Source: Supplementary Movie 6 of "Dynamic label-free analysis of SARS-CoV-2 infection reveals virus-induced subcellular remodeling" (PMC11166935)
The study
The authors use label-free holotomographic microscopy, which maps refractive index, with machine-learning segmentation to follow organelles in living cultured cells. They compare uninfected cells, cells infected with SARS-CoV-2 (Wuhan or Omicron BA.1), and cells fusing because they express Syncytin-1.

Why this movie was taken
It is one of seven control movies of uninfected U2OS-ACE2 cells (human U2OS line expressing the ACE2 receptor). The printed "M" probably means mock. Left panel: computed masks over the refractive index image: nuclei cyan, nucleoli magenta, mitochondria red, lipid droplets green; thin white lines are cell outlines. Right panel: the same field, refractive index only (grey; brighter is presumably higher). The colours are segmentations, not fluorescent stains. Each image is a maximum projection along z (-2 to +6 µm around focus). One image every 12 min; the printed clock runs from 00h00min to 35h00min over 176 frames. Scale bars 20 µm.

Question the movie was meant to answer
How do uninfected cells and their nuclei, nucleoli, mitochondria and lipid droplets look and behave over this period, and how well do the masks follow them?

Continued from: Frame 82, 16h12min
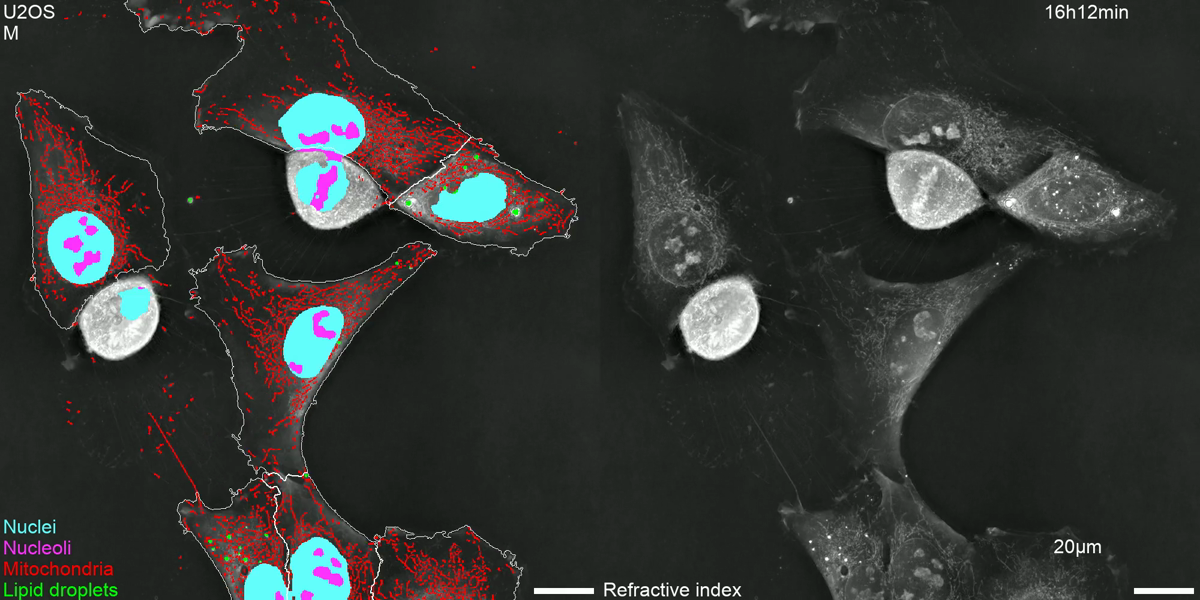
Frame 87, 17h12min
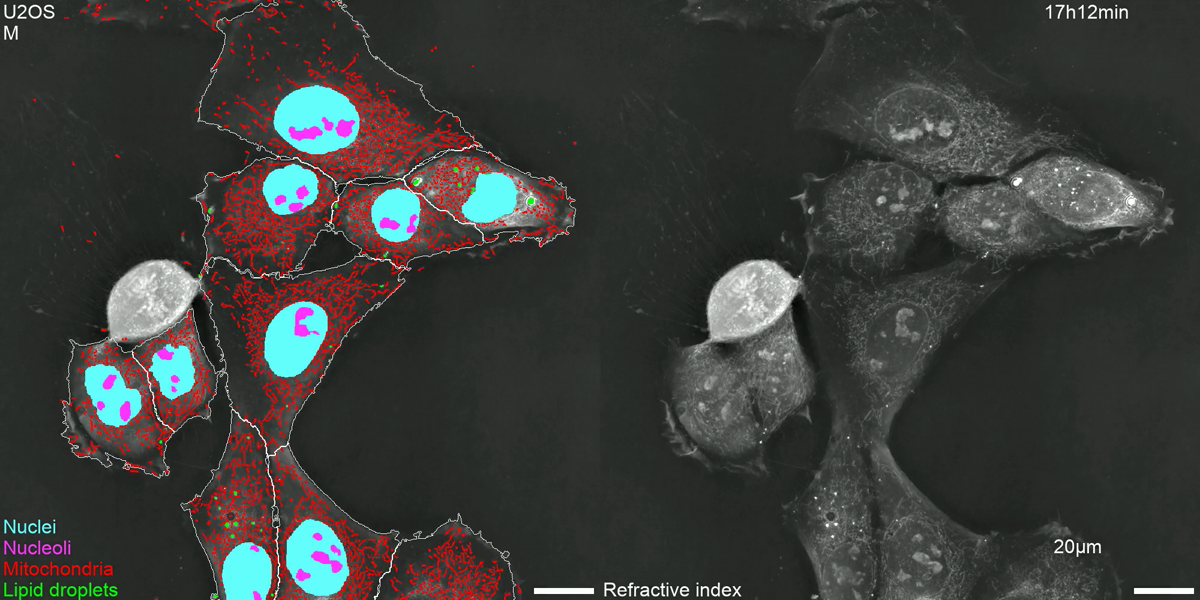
Both rounded cells have completed mitosis, and the neighbour of one is now rounding in turn. The second-division cell split first. By 16h24min two spheres lay across the former plate, toward its neighbours on either side, each with a dense band, probably segregated chromosomes. The first-division cell followed by 16h36min. All four daughters then spread, regaining mitochondrial masks within 12–24 minutes of separating and showing nuclei with nucleoli by 17h12min. The ragged nuclear masks in the lower pair probably reflect nuclei still re-forming and expanding, not multinucleation.

The cell above that pair was still spread at 17h00min, though brighter and with smaller nucleoli, as expected when nucleoli disassemble before mitosis. By 17h12min it was a dense lemon shape drawn toward its remaining contacts, with faint retraction fibres behind. It is probably the sister of the cell that just divided, so rounding about an hour apart would fit inherited cell-cycle timing.

The new upper daughters also close most of the gap to the central cell, but seams remain and nothing indicates fusion.

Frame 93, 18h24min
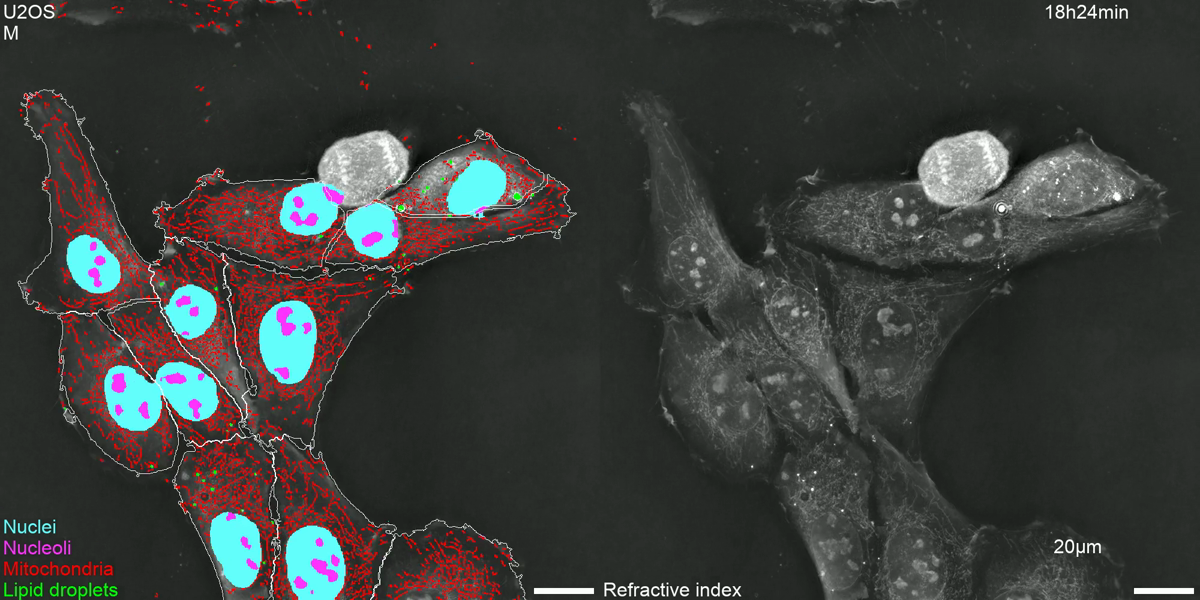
The rounded first-division cell has completed mitosis, while the large cell at the top has entered it. The first cell showed a probable metaphase band at 17h24min and, twelve minutes later, two dense lobes joined by a narrow bridge. By 18h12min each daughter had one nucleus with nucleoli. One then stretched far into free space with mitochondria aligned along its extension; its sister slid into the slit beside the central cell. Their masks returned at different times, as each thinned.

The top cell began retracting by 17h48min, yet kept its nucleus and nucleoli until 18h00min. At 18h12min it was a sphere, and now two bright bands suggest chromosomes separating in anaphase. Its nucleolar row marks it as probably the sister of the cell that split at 16h24min, a second loosely synchronous sister pair. The nucleolus call at its edge is false.

The lower pair's nuclei are now smooth-edged, supporting post-mitotic re-formation. Adjoining nuclei here come from division; nothing indicates fusion.

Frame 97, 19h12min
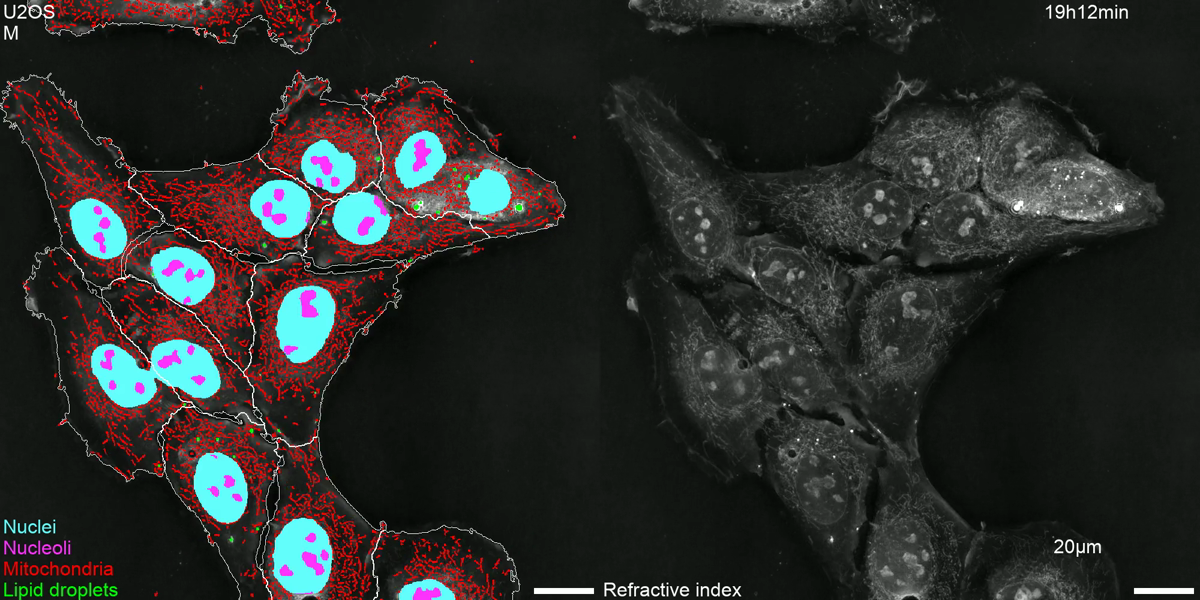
The large top cell has completed mitosis, confirming the two bands at 18h24min as anaphase chromosomes. By 18h36min two spheres, each with a dense chromatin mass, lay along the direction in which the bands had separated. Both daughters then spread beside their neighbours, presumably rebuilding adhesions, and thin ruffled edges reached into free space. Nuclei were called in both at 18h48min, but only the daughter next to the granular cell kept its mask at 19h00min, while its sister's nucleoli stayed visible; by 19h12min each daughter had one nucleus with nucleoli.

The granular cell's nucleus mask briefly merged with the nearer daughter's at 19h00min, and their outlines still appear joined. Refractive index shows a sharp edge between them, so overlap explains this apparent two-nucleus cell better than fusion.

The sister in the slit withdrew its thin tail, broadened and closed much of the gap to the third-division daughter. Farther down, the lower granular cell migrated upward, its nucleus travelling about 20 µm, and slits opened between it and its neighbours, probably as contacts peeled apart.

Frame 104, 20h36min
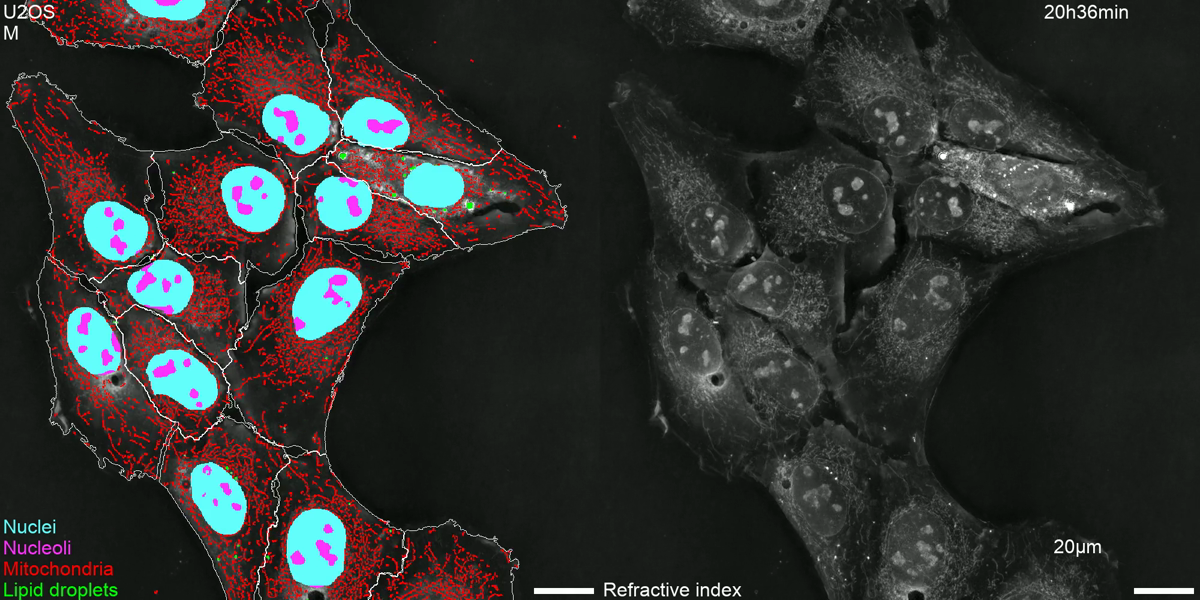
The two newest daughters complete post-mitotic spreading and fill the free ground above the group. Between 19h12min and 19h36min they replace their ruffled edges with broad sheets; one reaches the cell above, which is itself advancing, and the other extends along the granular cell. Mitochondria fill the new sheets, presumably following microtubules behind actin-driven edges. The granular cell narrows and dims by 20h36min, and a straight slit separates it from the daughter. Their nuclear masks joined and parted again, strengthening the overlap explanation over fusion.

The 16h24min daughter farther from the granular cell (the central cell from here on) and the cell below it, the sister that filled the slit, gather mitochondria around their nuclei, leaving organelle-poor lamellae, while gaps widen between the central cell and its neighbours, probably as adhesions peel apart. The nuclear masks of the pair born at 16h36min also merge briefly, but a slit then opens between these sisters.

The outer of those sisters shows a small vacuole from about 19h48min; by 20h36min it is about 3 µm wide with a bright rim, and the nucleolus call touching it at 20h24min is probably false. No cell divides or visibly fuses.

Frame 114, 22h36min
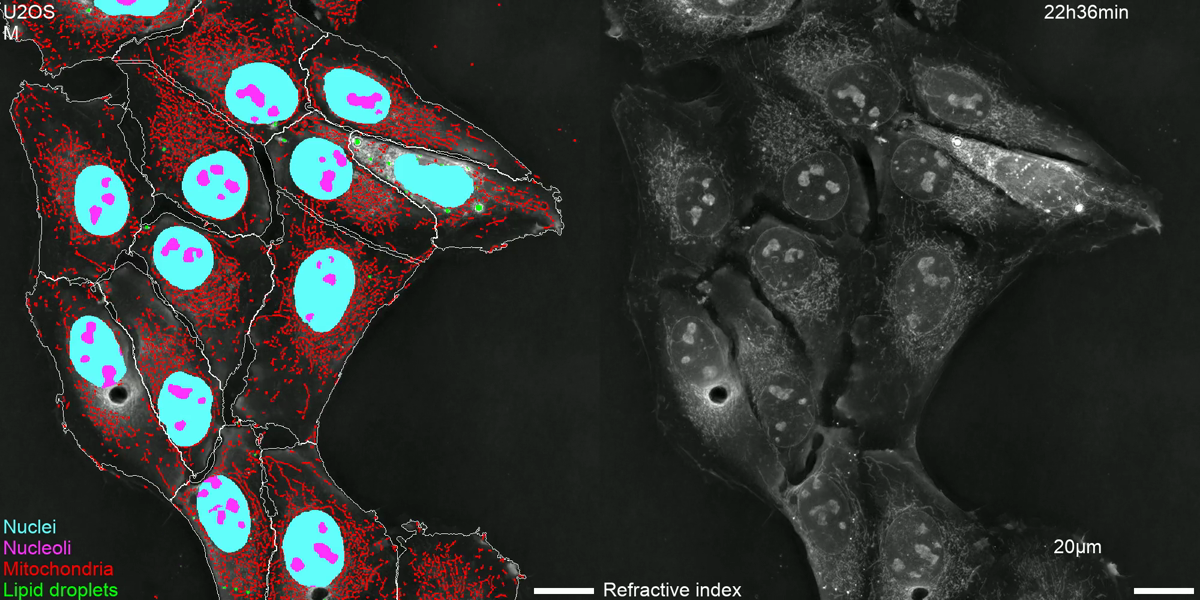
The cells remain in interphase, trading ground by migration without dividing or visibly fusing. The central cell moves outward into the free pocket between its two upper neighbours: its nucleus travels roughly 13 µm, and a broad upper sheet, probably actin-driven, fills with mitochondria. Its trailing side peels away, opening a long slit by 21h36min that partly closes later. The cell below it, which is the left-hand cell's sister, spreads a bright-edged lamella from 21h12min, and by 22h36min meets the large cell opposite, the third-division daughter, along a seam. A slit behind it probably marks lost adhesion.

The vacuole in the outer cell grows from about 3 to 5 µm beside the nucleus, like the earlier large vacuole, again suggesting fluid uptake or vesicle fusion. The nucleolus call extending toward its rim is probably false.

The granular cell narrows and brightens, consistent with thickening, and slits separate it from its neighbours. The large cell's nucleoli look fainter, and their masks shrink, but it stays spread, so mitotic entry is unproven.

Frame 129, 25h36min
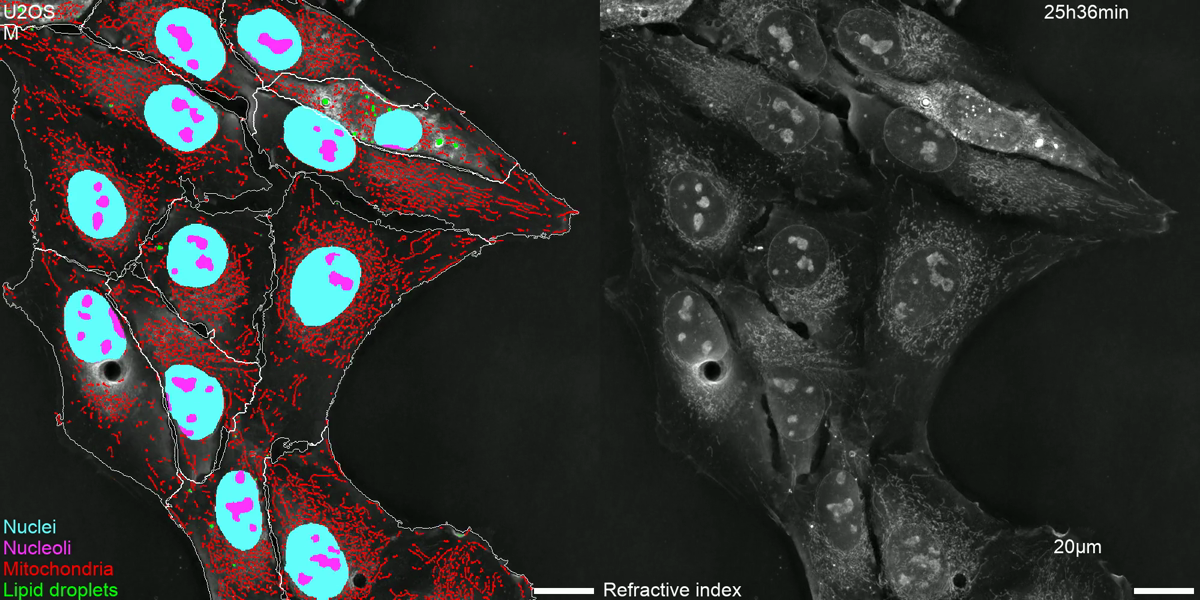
The cells remain in interphase, and several upper cells now migrate together. The two newest daughters and the central cell shift up and outward; the daughters' nuclei travel about 29–34 µm and the central cell's about 25 µm, while the left-hand cell and the large cell keep their nuclei almost in place. This difference in motion probably peels contacts apart: a gap opens along the large cell's upper side from about 23h36min, and another widens behind the central cell by 25h12min. The central cell trails an organelle-poor sheet, with mitochondria mostly toward its advancing side.

The inner daughter of the 16h36min division spreads toward the large cell by 25h36min, sending mitochondria into the new sheet as the lower lamella of the cell above it withdraws. Neighbours thus refill ground as others leave it.

The large cell keeps its nucleoli and stays spread, so the earlier dimming did not herald mitosis. The outer cell's vacuole now grows only slowly, from about 5.3 to 5.9 µm. The granular cell's ragged, changing nuclear mask is segmentation error; no fusion is visible.

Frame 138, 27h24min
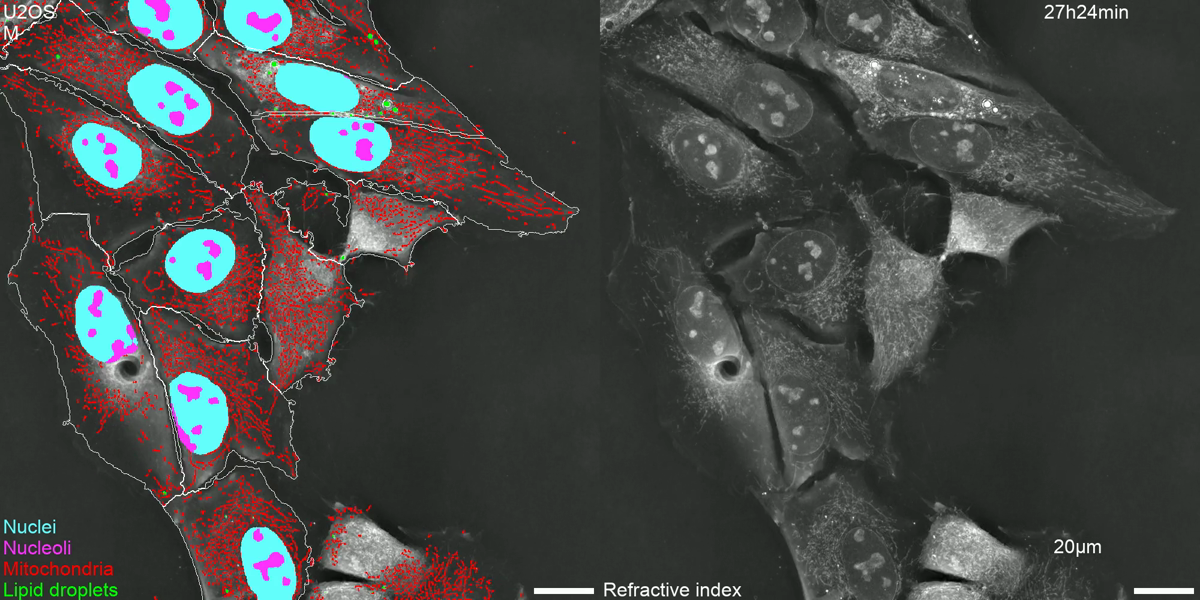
Two probable sisters have divided almost together: the large cell and the vacuole-bearing cell at the bottom edge, the two daughters of the third division if identities held across 13h00min. Both were spread with nucleoli at 26h24min. The bottom cell drew in to a teardrop by 26h36min, was a dense dome by 26h48min and by 27h00min had split into two lobes, each with a bright chromatin band. The large cell was then still one dense, tethered triangle crossed by a probable metaphase plate, which the masks called a nucleolus; at 26h48min its nucleus had been mottled with fading nucleoli, a more convincing mitotic sign than the dimming at 22h36min. By 27h12min it was two lobes. It never became a full sphere, probably because neighbours held it.

Its daughters stay attached to different neighbours as they respread, with a hole opening between them and a bright point at their remaining contact, probably the midbody. Mitochondrial masks have returned but not nuclear ones, so daughter nuclei remain unconfirmed.

The inner 16h36min daughter fans its mitochondria-filled edge into vacated ground. The left-hand cell now migrates upward, its nucleus moving about 17 µm. The granular cell dims, presumably thinning, and regains a smooth nuclear mask. No fusion is visible.

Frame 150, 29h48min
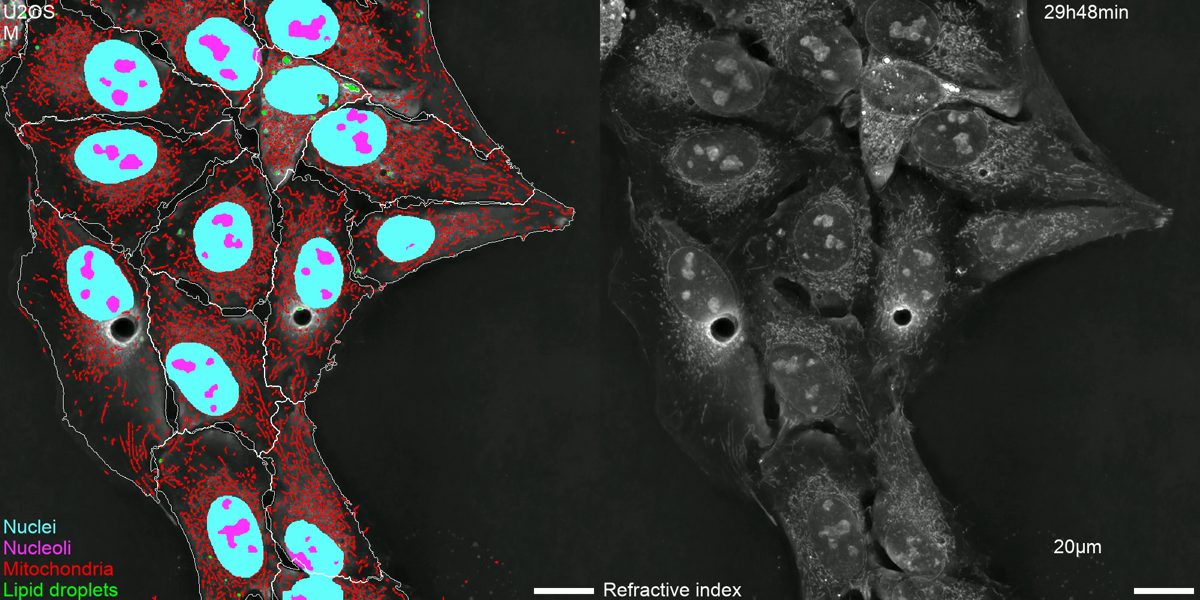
Both divisions are complete: the large cell's daughters have become flat interphase cells, each with a single nucleus. Nuclear masks returned by 27h36min, nucleolus calls were present in both by 28h12min, and the hole between them closed as the sisters spread. The outer sister stretches to a point along its neighbour; its nucleoli are called intermittently, probably because mitochondria overlie them. The bright point at their last contact stays between them for more than two hours, supporting a midbody or its remnant; in other cells remnants can persist for many hours (PMC7994562). At the bottom edge, the upper daughter also regains a nucleus and extends along its neighbour to meet the cells above.

In the inner sister, two small vacuoles visible beside the nucleus at 27h48min are still separate at 28h12min, touch by 28h36min and give way to one by 29h00min, probably by fusion. That vacuole is about 5 µm wide by 29h48min. The outer cell's vacuole also grows, from about 6 to 7.5 µm.

The granular cell contracts, brightens and points a short process downward. The nucleus call beside the lower cell, gone by 29h24min, was false. Sharp seams persist, with no visible cell fusion.

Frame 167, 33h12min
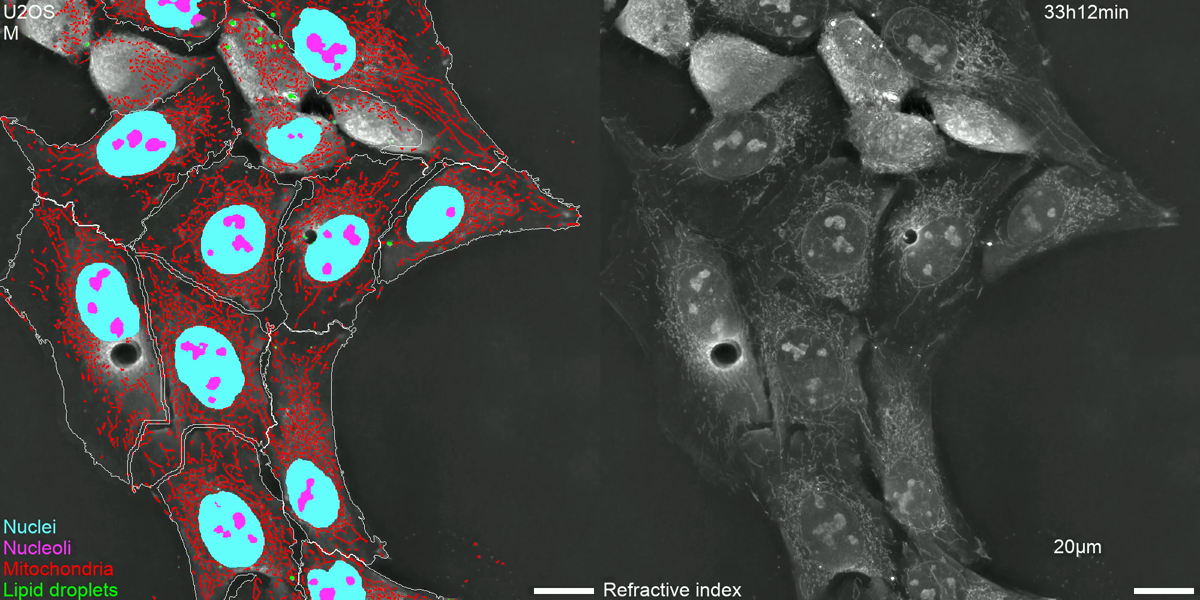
Two sisters divide almost together: the cell beside the granular cell and the upper-left cell, formerly the central cell, both born at 16h24min. The first was spread with nucleoli at 32h00min and had a mottled nucleus, probably condensing chromatin, by 32h24min. At 32h36min it is a dense lemon shape, and the upright "nucleolus" mask across it is probably the metaphase plate; at 32h48min two chromosome sets have parted inside a dense sphere, and by 33h00min there are two bodies. The upper-left cell was flat at 32h36min and dense with a faint central band at 32h48min; by 33h00min it is two spheres, each with a bright chromatin bar. Both thus cleave within the same 12 minutes, about 16.5 hours after birth, as inherited cell-cycle timing would predict. By 33h12min all four daughters begin to flatten; only one has a nuclear mask.

The inner sister broadens. Its vacuole turns lobed at 30h36min, then rounds up at about 4 µm with a dense inclusion inside, and comes to lie on the other side of the nucleus. In macrophages, macropinosomes shrink by losing ions and water (PMC9203271); pieces may also have split off. The outer cell's vacuole persists. The granular cell withdraws its downward process, thins, then contracts again without visibly dividing. No fusion is visible.

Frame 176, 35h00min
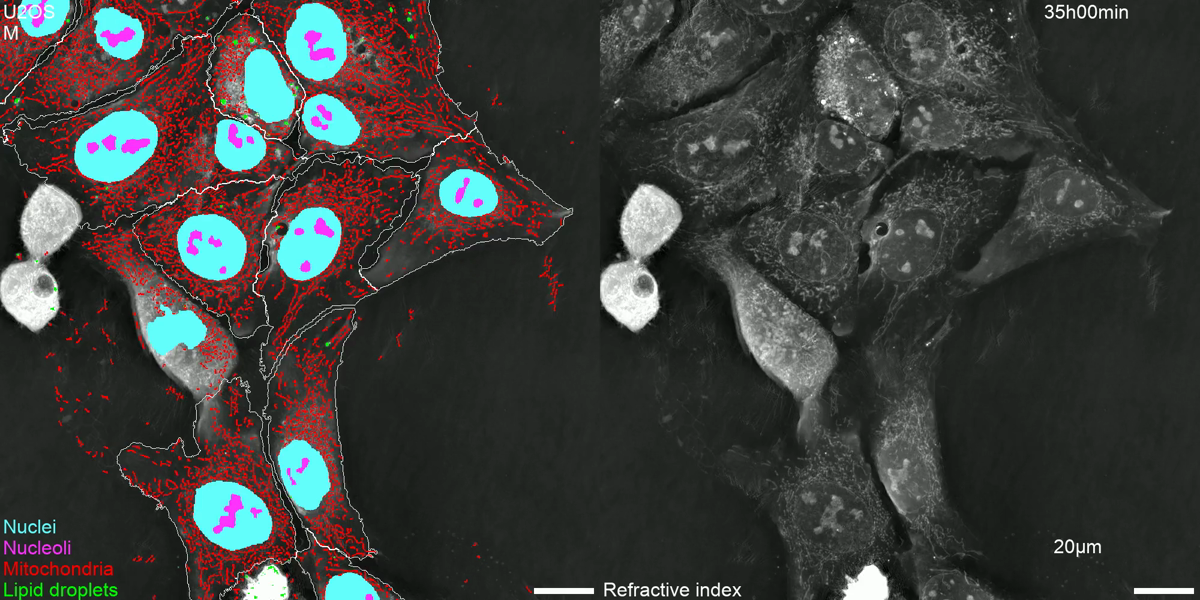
The vacuole-bearing outer cell has divided, and the cell beside it, its sister from the 16h36min division, is probably entering mitosis. At 34h24min the outer cell was still attached, but drawing in and brightening, with small, fading nucleoli. At 34h36min it was a dense sphere with a bright band, probably chromosomes, and by 34h48min two dense spheres joined by a narrow bridge stood in its place, so rounding and cleavage fit within 24 clock minutes. The vacuole passed whole to the lower daughter, as at 12h48min, and both daughters are becoming angular as they start to respread. The sister, spread with shrinking nucleoli at 34h48min, has become a dense spindle tethered at both ends; its ragged nuclear mask lacks nucleoli. Two sisters about 18 hours old thus reach mitosis within about half an hour. The mitochondrial calls on the cleared ground are probably retraction fibres.

By 33h36min the daughters of the two preceding divisions were flattening with single nuclei. The dense body at the bottom edge, present since 33h48min, may be dead or rounded; it is far denser than the mitotic spheres. The granular cell never visibly divided. The seams and gaps persist, and no fusion is visible at the end of this uninfected recording.

